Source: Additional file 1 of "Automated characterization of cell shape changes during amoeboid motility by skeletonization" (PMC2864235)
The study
The authors develop an automated image analysis method that reduces the outline of a moving cell to a skeleton of connected lines, compares successive frames to detect protrusions and retractions, and groups these activities into individual pseudopods by tracking backwards in time. They illustrate it on movies of chemotaxing Dictyostelium cells.

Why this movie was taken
It is the example used to illustrate the method on a single cell. A developed Dictyostelium AX3 cell (an axenic laboratory strain) is in a shallow cAMP gradient; the gradient direction is not marked in the two frames seen. Single panel, DIC (no fluorescence), 1 s per frame, clock 0 to 100 s, scale bar 2 µm. Overlaid by the software on the analysed cell: red arrows, detected protrusions; blue arrows, detected retractions; each arrow shows the direction of local membrane movement. P plus a number is the pseudopod ID. Other cells in view carry no labels in the two frames seen. The raw movie came from N. Andrew and R. H. Insall.

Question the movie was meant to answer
Where and when does the cell extend and retract pseudopods as it moves, and how does each pseudopod behave over time?

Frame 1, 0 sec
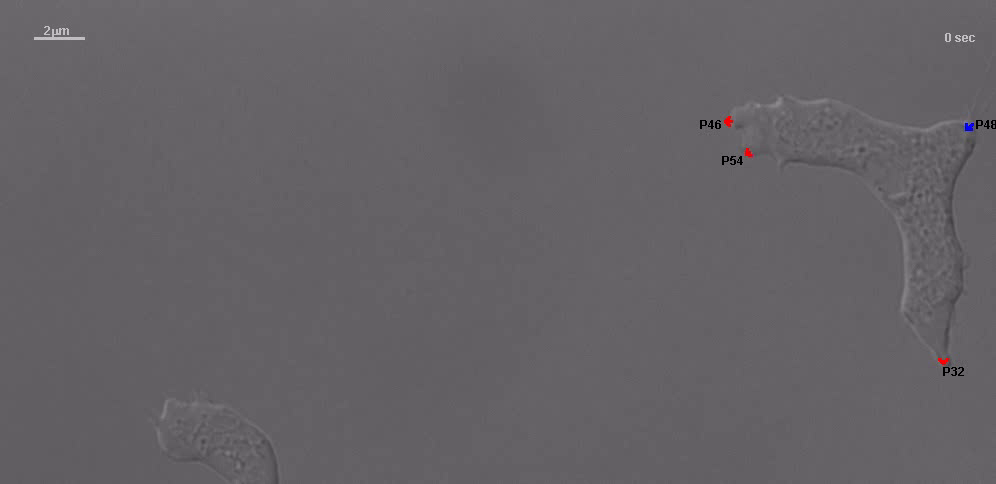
A developed Dictyostelium cell crawls by pushing out actin-filled pseudopods and pulling in the rest of its body. In other work on these cells, cAMP receptors acting through G proteins and Ras bias where SCAR/WAVE and Arp2/3 build branched actin, while myosin II contracts the cortex at the rear and sides. New pseudopods mostly arise by splitting an existing one, and the gradient may steer mainly by favouring which branch survives (PMC3096608). Tracking each protrusion and retraction helps test how that choice is made.

The cell is now stretched into two arms, of which only one looks like a clear front. That arm ends in a smooth, organelle-free zone, as expected where dense actin excludes granules, and this zone has two neighbouring lobes, P46 and P54, both marked as advancing, so the front is probably splitting. The other arm, P32, is also marked as extending slightly, but it tapers to a narrow point, which would suit a tail being drawn out as well as a small pseudopod. The corner where the arms meet, P48, is being retracted and has fine strands beyond it, probably retraction fibres still stuck to the substrate, so it is part of the rear. Granular cytoplasm fills both arms, so much of the body still lies in each. With the gradient direction unmarked, this frame cannot show which arm points up-gradient.

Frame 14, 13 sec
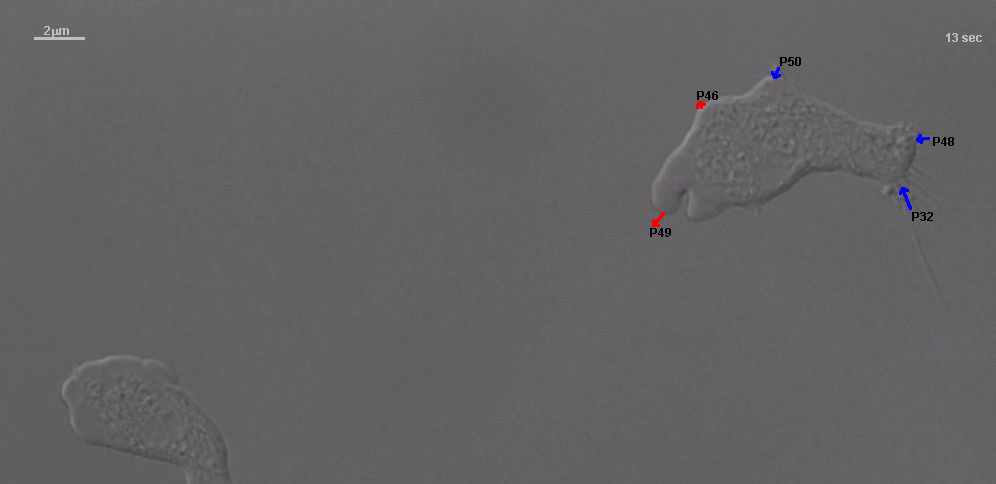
The cell has settled which arm is the front: the P32 arm collapsed, and the opposite front took the body. P32 switched to retraction within about 2 s and withdrew by roughly 7 µm in all, leaving a long, thin retraction fibre stuck to the substrate. Its stump merged with the P48 corner into a single rear that is now being pulled forward. Myosin II contraction, together with loosening adhesions, probably drove this collapse, and granular cytoplasm filled the widening front as the arm emptied.

At that front, the notch between P46 and P54 filled within about 2 s, leaving one straight and then rounded clear edge, so that first split did not last. P49 then appeared by 9 s and outgrew its neighbours, and a cleft now separates it from the adjacent lobe, so the front is splitting again. P50, on the flank, crept out by about 0.6 µm until 10 s and is now retracting.

The neighbouring cell advanced in much the same direction, which fits a shared gradient but does not prove one.

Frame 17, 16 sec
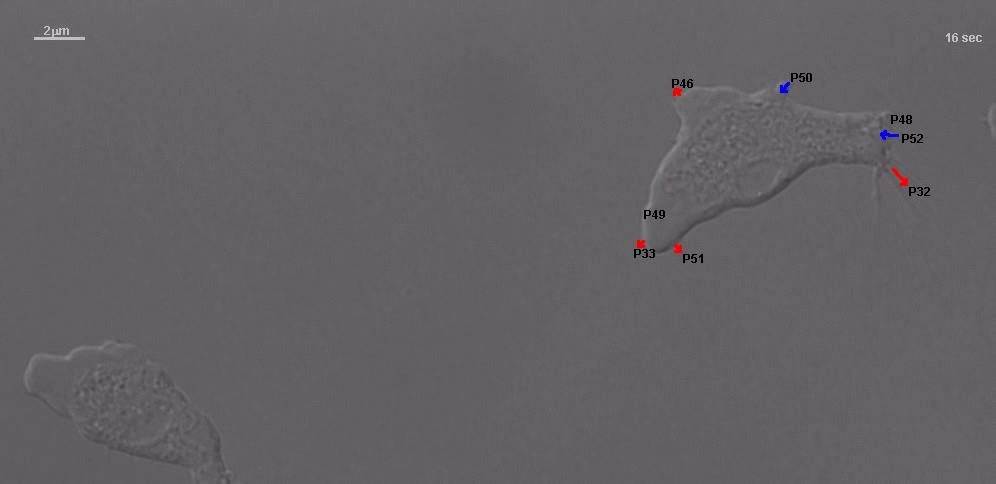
The cell has merged one split at its front and opened a wider one. The cleft beside P49 disappeared within a second, leaving one tapered tip now tracked as P33/P49, so I was wrong that this cleft marked a lasting split. Probably both lobes kept extending until the gap filled.

This tip advanced until 15 s, then nearly stopped. Meanwhile P46 pushed out by about 1 µm, mostly after 14 s, as a clear, granule-free corner, leaving a concave edge between the two fronts. Actin assembly may be shifting towards P46, though neither front has retracted. P50 flickers without lasting growth.

The rear moved forward about 1.3 µm, keeping pace, probably by myosin II contraction and adhesion release. P32's "protrusion" at 16 s probably reflects retraction fibres entering the outline, because the cell body did not extend there.

The neighbour pushed out a rounded, clear knob within 2 s, which then broadened into its front; it could be a bleb or a fast pseudopod.

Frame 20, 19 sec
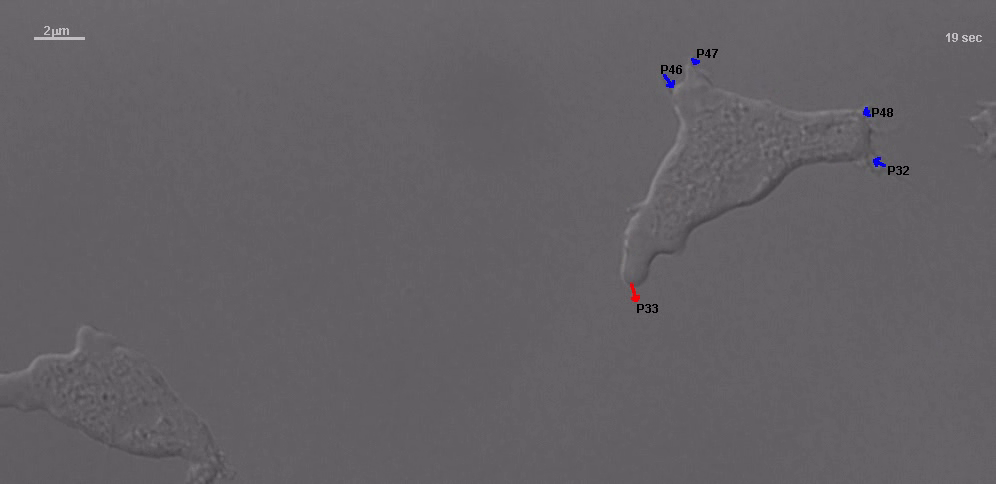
The cell is shifting its growth back to the P33 arm, so my guess that actin assembly was moving towards P46 now looks wrong. P33 had nearly stalled, but by 17 s its tip had become blunt with two corners. Then one corner grew into a narrow, clear finger, advancing about 1.5 µm in total, while the other, near P51, stayed behind as a shoulder. This looks like a split with one branch winning, turning the front through a new angle.

P46 edged outward until 18 s, and a thin spike, P47, grew beside it; both switched to retraction at 19 s. Competition for actin regulators or membrane tension could explain the switch, but one second of retraction does not prove P46 has lost.

The rear advanced only about 0.6 µm, slower than before. P32's reversal at 17 s supports my view that its protrusion was fibre detection. P50's bump flattened away.

The neighbour lengthened its front and raised a second projection on its flank.

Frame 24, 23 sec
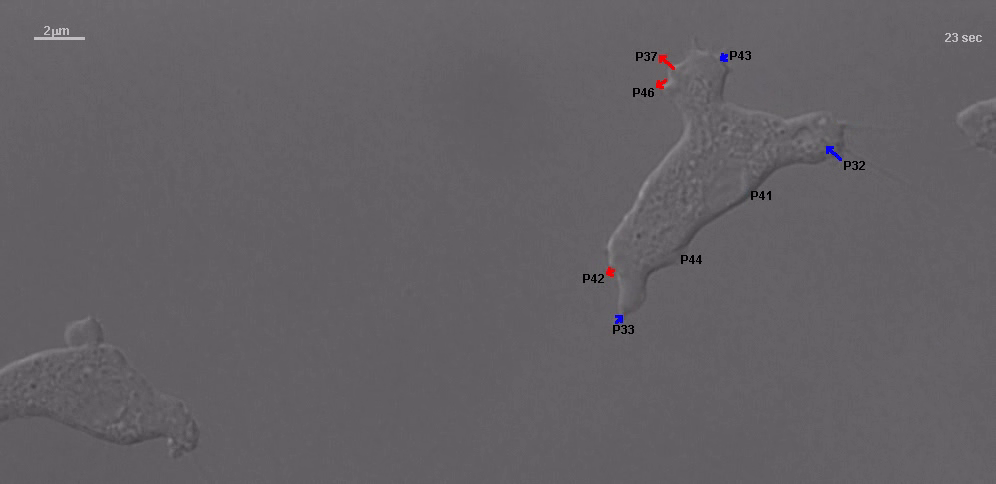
The cell has revived its second front, so last note's shift towards P33 was only temporary. The P33 finger lengthened by about 1.3 µm, mostly by 21 s, then stalled and was just starting to retract at 23 s. Granular cytoplasm moved towards its base, while a small bulge, P42, appeared on its flank.

Meanwhile, the P46/P47 region reversed its brief retraction and grew into a clear column by 21 s, as expected for an actin-rich pseudopod that excludes granules. Granules entered the column at 22 s and filled much of it by 23 s, when its head broadened sideways at P37 and P46 while P43 pulled back slightly. The cell is again committing cytoplasm to both arms, so neither has won.

The rear withdrew by roughly 1 µm, more at the P32 corner, exposing long retraction fibres. Myosin II contraction probably pulls it in and may help push cytoplasm into the new arm.

The neighbour's flank projection became a rounded, narrow-necked knob, possibly a bleb or a poorly attached pseudopod.

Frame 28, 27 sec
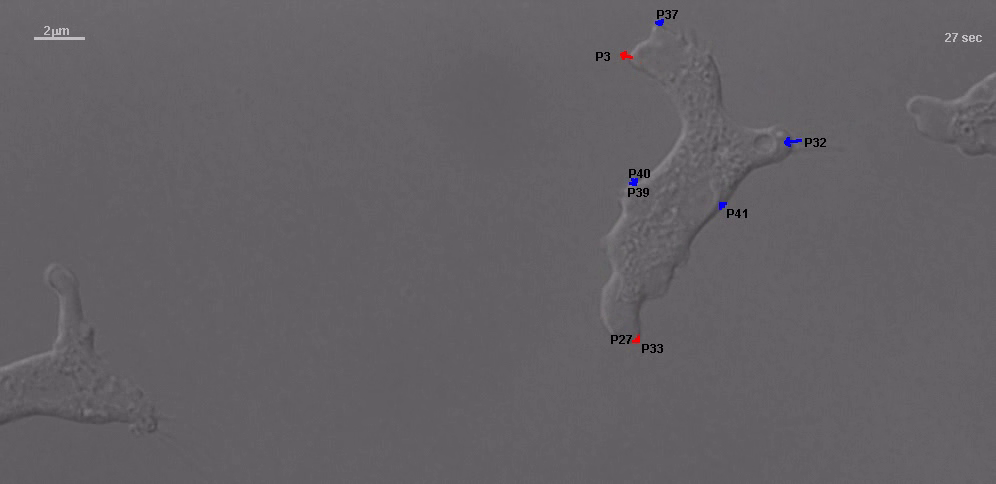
The cell is still feeding both fronts, and is paying for this by shortening its rear. The P33 finger recovered from the start of retraction at 23 s: it rounded, widened and advanced about 1 µm, mostly after 25 s, so that pullback was only a pause. The opposite arm turned as it grew. Its clear head extended sideways by about 1.5 µm, first at P37 and then at P3, while granules filled the column behind and P37 stalled by 27 s. Actin assembly has probably moved to P3, bending this arm towards the way the neighbours travel. P39 and P42 on the flank only flickered.

The P32 corner withdrew by about 2 µm and lost most of its granules, leaving a narrow stump around a round vacuole, possibly the contractile vacuole.

The neighbour's knob grew into a thin column about 3 µm long, so sustained growth now favours a poorly attached pseudopod over a bleb. A third cell advances with a clear front in a similar direction, which again fits a shared gradient.

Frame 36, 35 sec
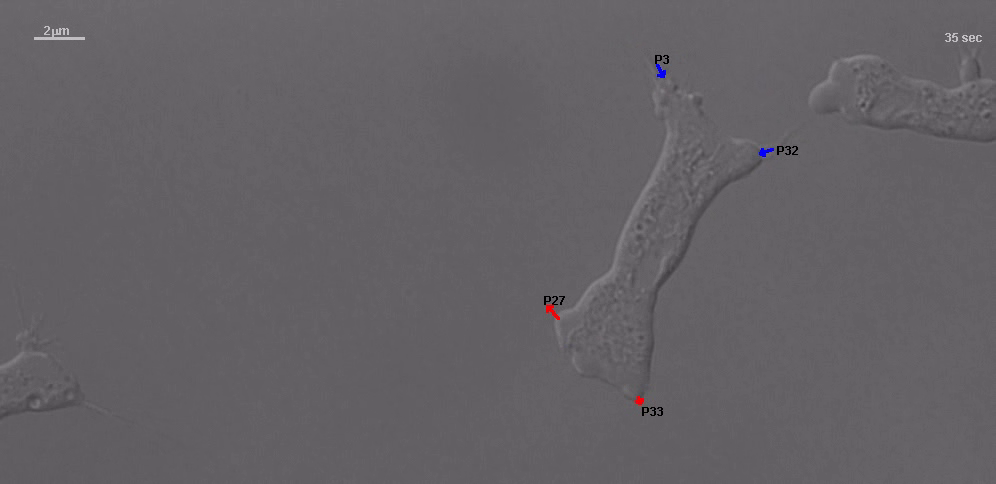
The cell has finally chosen a front: the arm carrying P3 and P37 is collapsing, while P33 spread into a broad fan and carried its tip about 2.5 µm forward. P3 extended until 28 s but was retracting by 30 s. P37 then pulled in sharply from 32 s, leaving a shrivelled tuft at least 2 µm back and a narrower arm, probably through lost actin assembly plus myosin II contraction.

At the other end, P27 split from the P33 finger and pushed sideways, leaving a concave edge between two clear corners by 32 s. Granules then filled the fan. P27's first corner stopped and pulled back from 33 s, and growth restarted about 2 µm away on the flank, towards the neighbours' direction of travel, so the P27 that continues is really a second site. P3 pointed that way too, so orientation alone did not save it.

The vacuole at P32 persisted as a sharp circle until 33 s and was gone at 34 s, fitting contractile-vacuole discharge, though it may have left focus.

The departing neighbour's column shrank to a tuft with fine strands, probably retraction fibres, so I may have overstated its poor attachment. The third cell advanced nearly 4 µm.

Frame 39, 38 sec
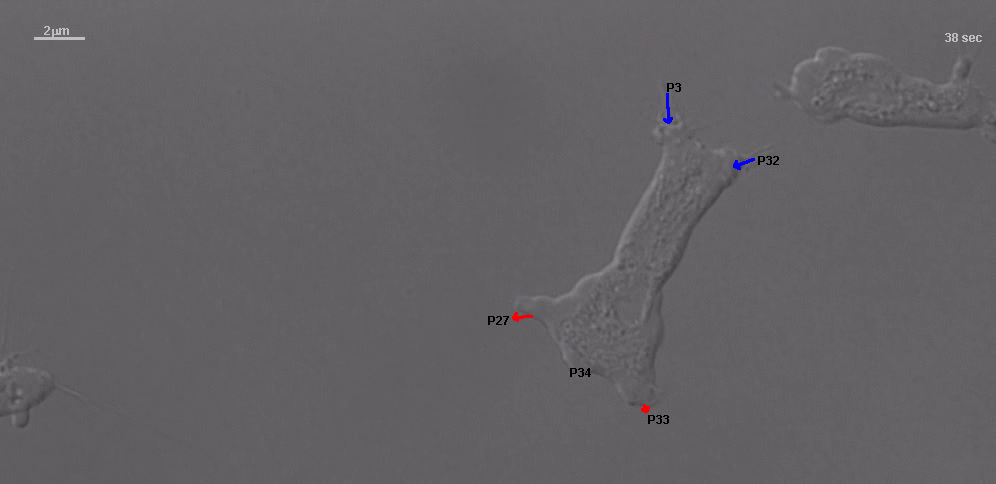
The cell has settled its front-to-rear axis, but its fan-shaped front is splitting again. P27 drew out from the corner as a clear, narrow pseudopod, growing steadily by about 1.5 µm, while P33 crept forward only about 0.3 µm. P34, on the edge between them, flickered between retraction and protrusion as that edge hollowed. Actin assembly is probably now strongest in P27, turning the cell towards the third cell's direction of travel. Granules still fill the fan's base rather than P27, so the body has not yet followed.

The old arms are merging into one blunt rear. P3 withdrew at an increasing rate and P32 pulled in mostly after 37 s, filling the notch between them and leaving fine retraction fibres. The late speed-up suggests adhesions giving way under myosin II contraction, while granules moved forward through the body.

The third cell's rounded leading lobe merged into its front within a second, and new lobes followed.

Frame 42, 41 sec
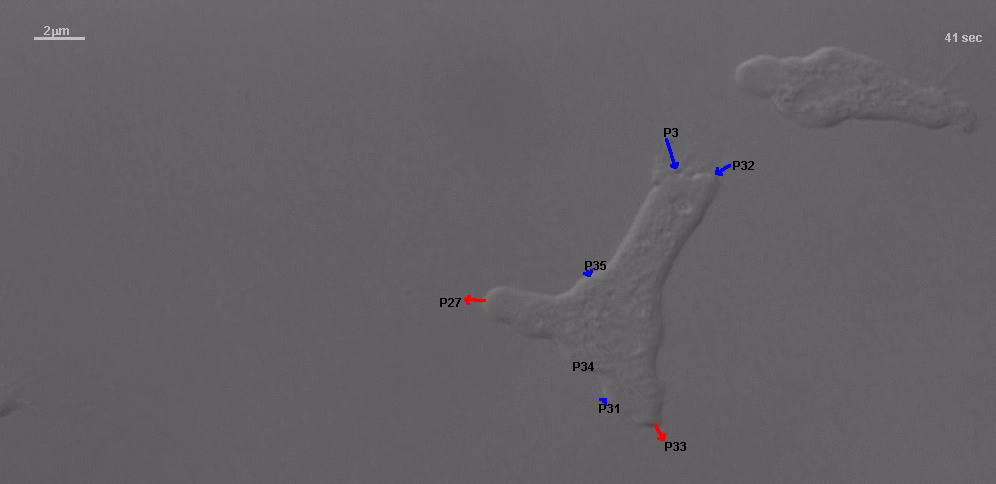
The cell is building two fronts from its split fan, with P27 ahead. P27 first swelled from a thin finger into a broad, clear lobe by 39 s, then lengthened, its tip gaining about 1.2 µm in all. Granules entered its base from 40 s, so the body is beginning to follow, as it had not at 38 s. P33 also revived, rounding into a clear knob and advancing about 0.8 µm, mostly after 39 s. Both fronts probably have active actin assembly, while the edge between them stayed hollow and P31 and P36 were only brief bumps.

The rear shortened into a blunt stump, leaving a fibrous tuft at P3; the tracker's last jump there probably partly reflects dropping this tuft from the outline. A round vacuole reappeared near the rear by 40 s, about 6 s after the earlier one vanished, strengthening the contractile-vacuole reading, though focus shifts keep this uncertain.

The third cell extended a clear lobe about 2 µm, parallel to P27.

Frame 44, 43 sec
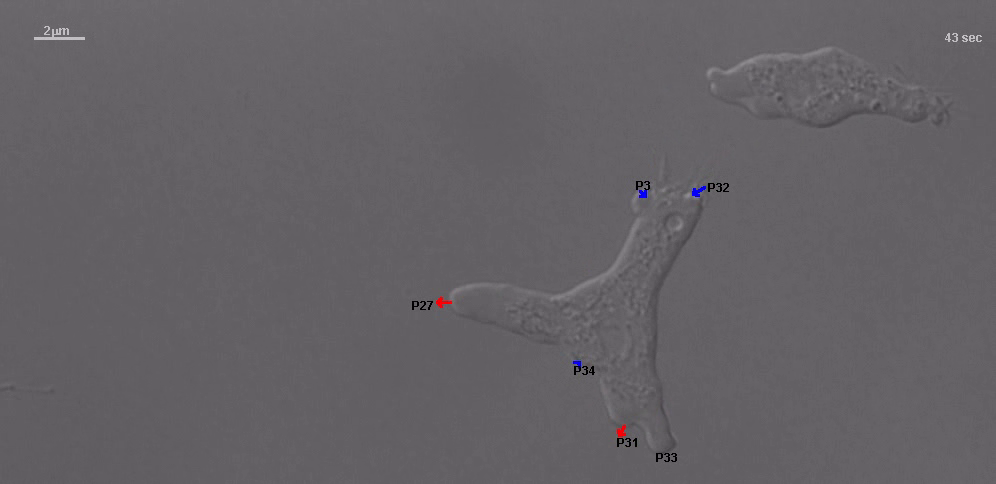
The cell is driving P27 forward as its main front, while the opposite front splits in two. P27 lengthened steadily by about 1.3 µm. Its clear cap stayed nearly 2 µm deep as granules flowed up behind it, so the cytoplasm is now following almost as fast as the tip advances. This fits actin assembly concentrated at the tip, with looser cytoplasm filling in behind.

P33 also gained about 1 µm, and beside it P31 switched from retraction to protrusion, leaving a notch between two lobes by 43 s. So my view of P31 as only a brief bump was premature. P34, at the hollow between the main fronts, is still being pulled in slightly.

The rear moved in by about 1 µm at P32, carrying the vacuole with it and leaving retraction fibres. A rounded bead persists at P3, perhaps a remnant of the collapsing arm or a small bleb driven by myosin contraction.

The third cell moved both its front and rear about 1 µm along P27's direction.

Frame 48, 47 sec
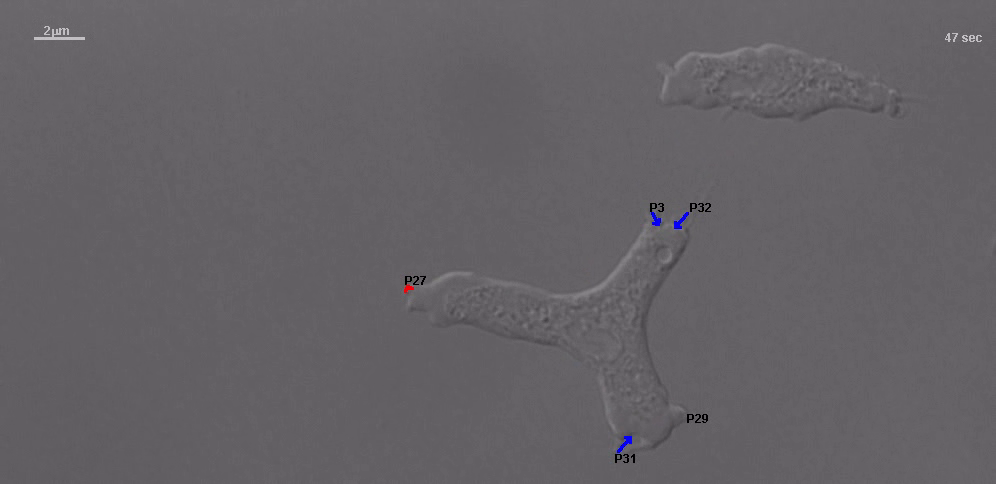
The cell is committing to P27 and shutting down the opposite front. P27 gained about 1.6 µm, speeding up until its tip reached its furthest point at 46 s. It then stalled for a second as its head widened, and by 47 s a narrow, uneven tip stood ahead of two shoulders, which may be the start of another split. Granules moved up about 2.2 µm and thinned the clear cap from about 2 to 1.5 µm, so the cytoplasm caught up as the tip stalled.

P31 and P33 both crept forward until 45 s, then lost their notch and became one rounded end that pulled back by roughly 0.5 µm. Their split therefore did not last. P29 rose on the outer flank at 45 s but stalled as a small knob. Actin assembly has probably faded at this end.

The rear withdrew by about 1.5 µm, absorbed the bead at P3 and carried the still undischarged vacuole forward, probably under myosin II contraction.

The third cell pushed out a rounded, clear knob at 44 s, which broadened into its new front; its rear followed.

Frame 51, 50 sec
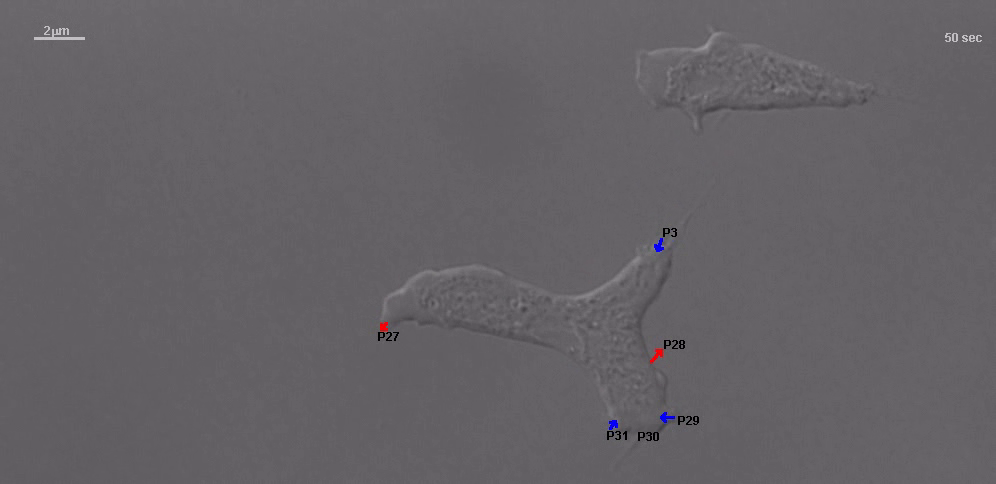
The cell is turning its remaining second front into another trailing end while P27 carries on as leader. The P31 end pulled in by about 0.7 µm and P29's knob sank back, leaving a fine strand beyond the end by 50 s, probably a retraction fibre. Only P28, a small clear flank bump raised from 49 s, protruded here; it could be a bleb or a minor pseudopod.

P27's uneven tip and shoulders merged into one wedge by 49 s, so the split I suggested did not follow. The front gained about 1 µm, then its growth moved to one corner, away from the rear arm, while granules kept pace. A smooth area at the arm junction, perhaps the nucleus, stretched towards P27's base.

The rear withdrew by about 1 µm and narrowed. Its vacuole shrank at 48 s and disappeared by 49 s, about 15 s after the last loss; shrinking before vanishing strengthens the contractile-vacuole discharge reading.

The third cell again broadened a rounded knob into its front.

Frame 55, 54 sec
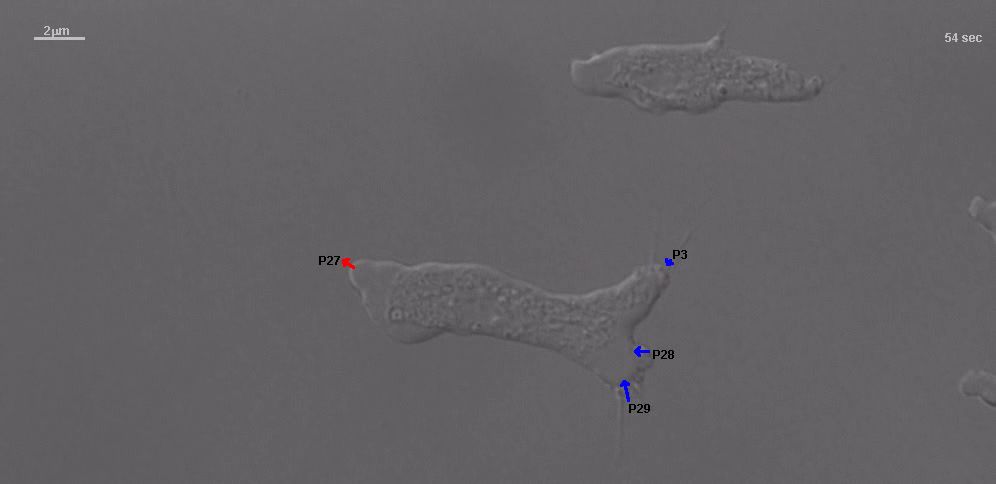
The cell is abandoning its failed second front and becoming a single body with one leader and a forked rear. The P31/P29 end shortened by about 1.8 µm, nearly half of it in the last second, as though adhesions gave way under myosin II contraction. Granules drained towards the body first, leaving a smooth end with a crinkled margin and lengthening retraction fibres, so here a granule-free zone marks collapse rather than an actin-rich front. P28 rounded up, then shrank from 52 s without becoming a pseudopod.

P3 withdrew only about 0.6 µm, and its brief "protrusion" is flicker; it may still be better anchored.

P27 gained roughly 1.5 µm, but growth crossed from one corner at 50 s to the opposite corner by 52 s, so the turn I noted was brief. A clear bulge also rose on the other flank from 53 s, possibly a bleb or new pseudopod.

The third cell shot out a rounded, clear knob that broadened by 53 s, its rear following.

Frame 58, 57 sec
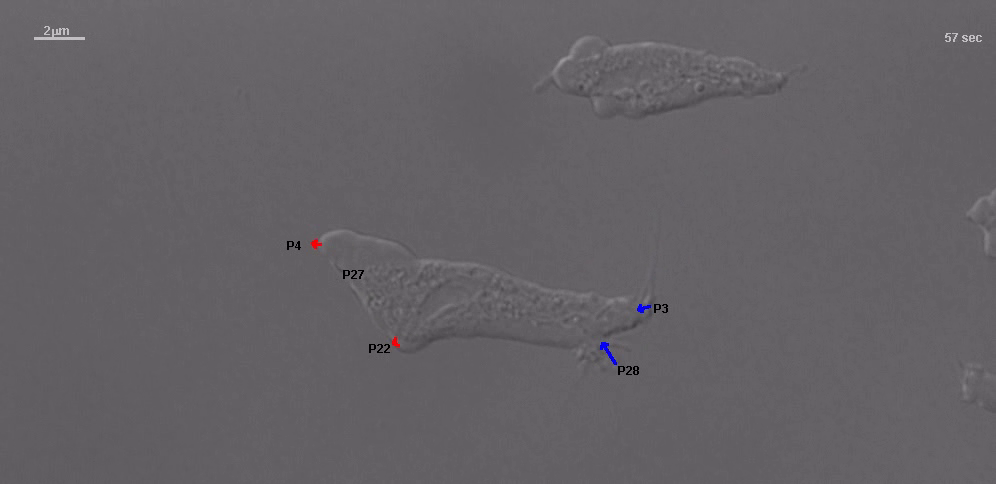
The cell has split its leading front again while resolving its forked rear into a single tapered tail. P4 arose as a clear bulge on the P27 corner by 55 s and broadened into a smooth lobe, carrying the tip about 1.5 µm forward. Granules packed up to P27's old edge but stayed out of P4, so actin assembly has probably moved into P4 while P27 stalled. The flank bulge seen earlier became P22, a corner creeping forward only slightly, so it is a weak rival so far.

P3 pulled in by about 2.2 µm, drawing out long retraction fibres, so any firmer anchorage I suggested was brief. The P28/P29 end sank into the body, leaving a crinkled, fibrous tuft; the tracker's last P28 jump may partly reflect dropping this tuft. Myosin II contraction probably drives both withdrawals.

The third cell raised a rounded, clear lobe beside its front within a second, possibly a bleb, plus a thin spike ahead.

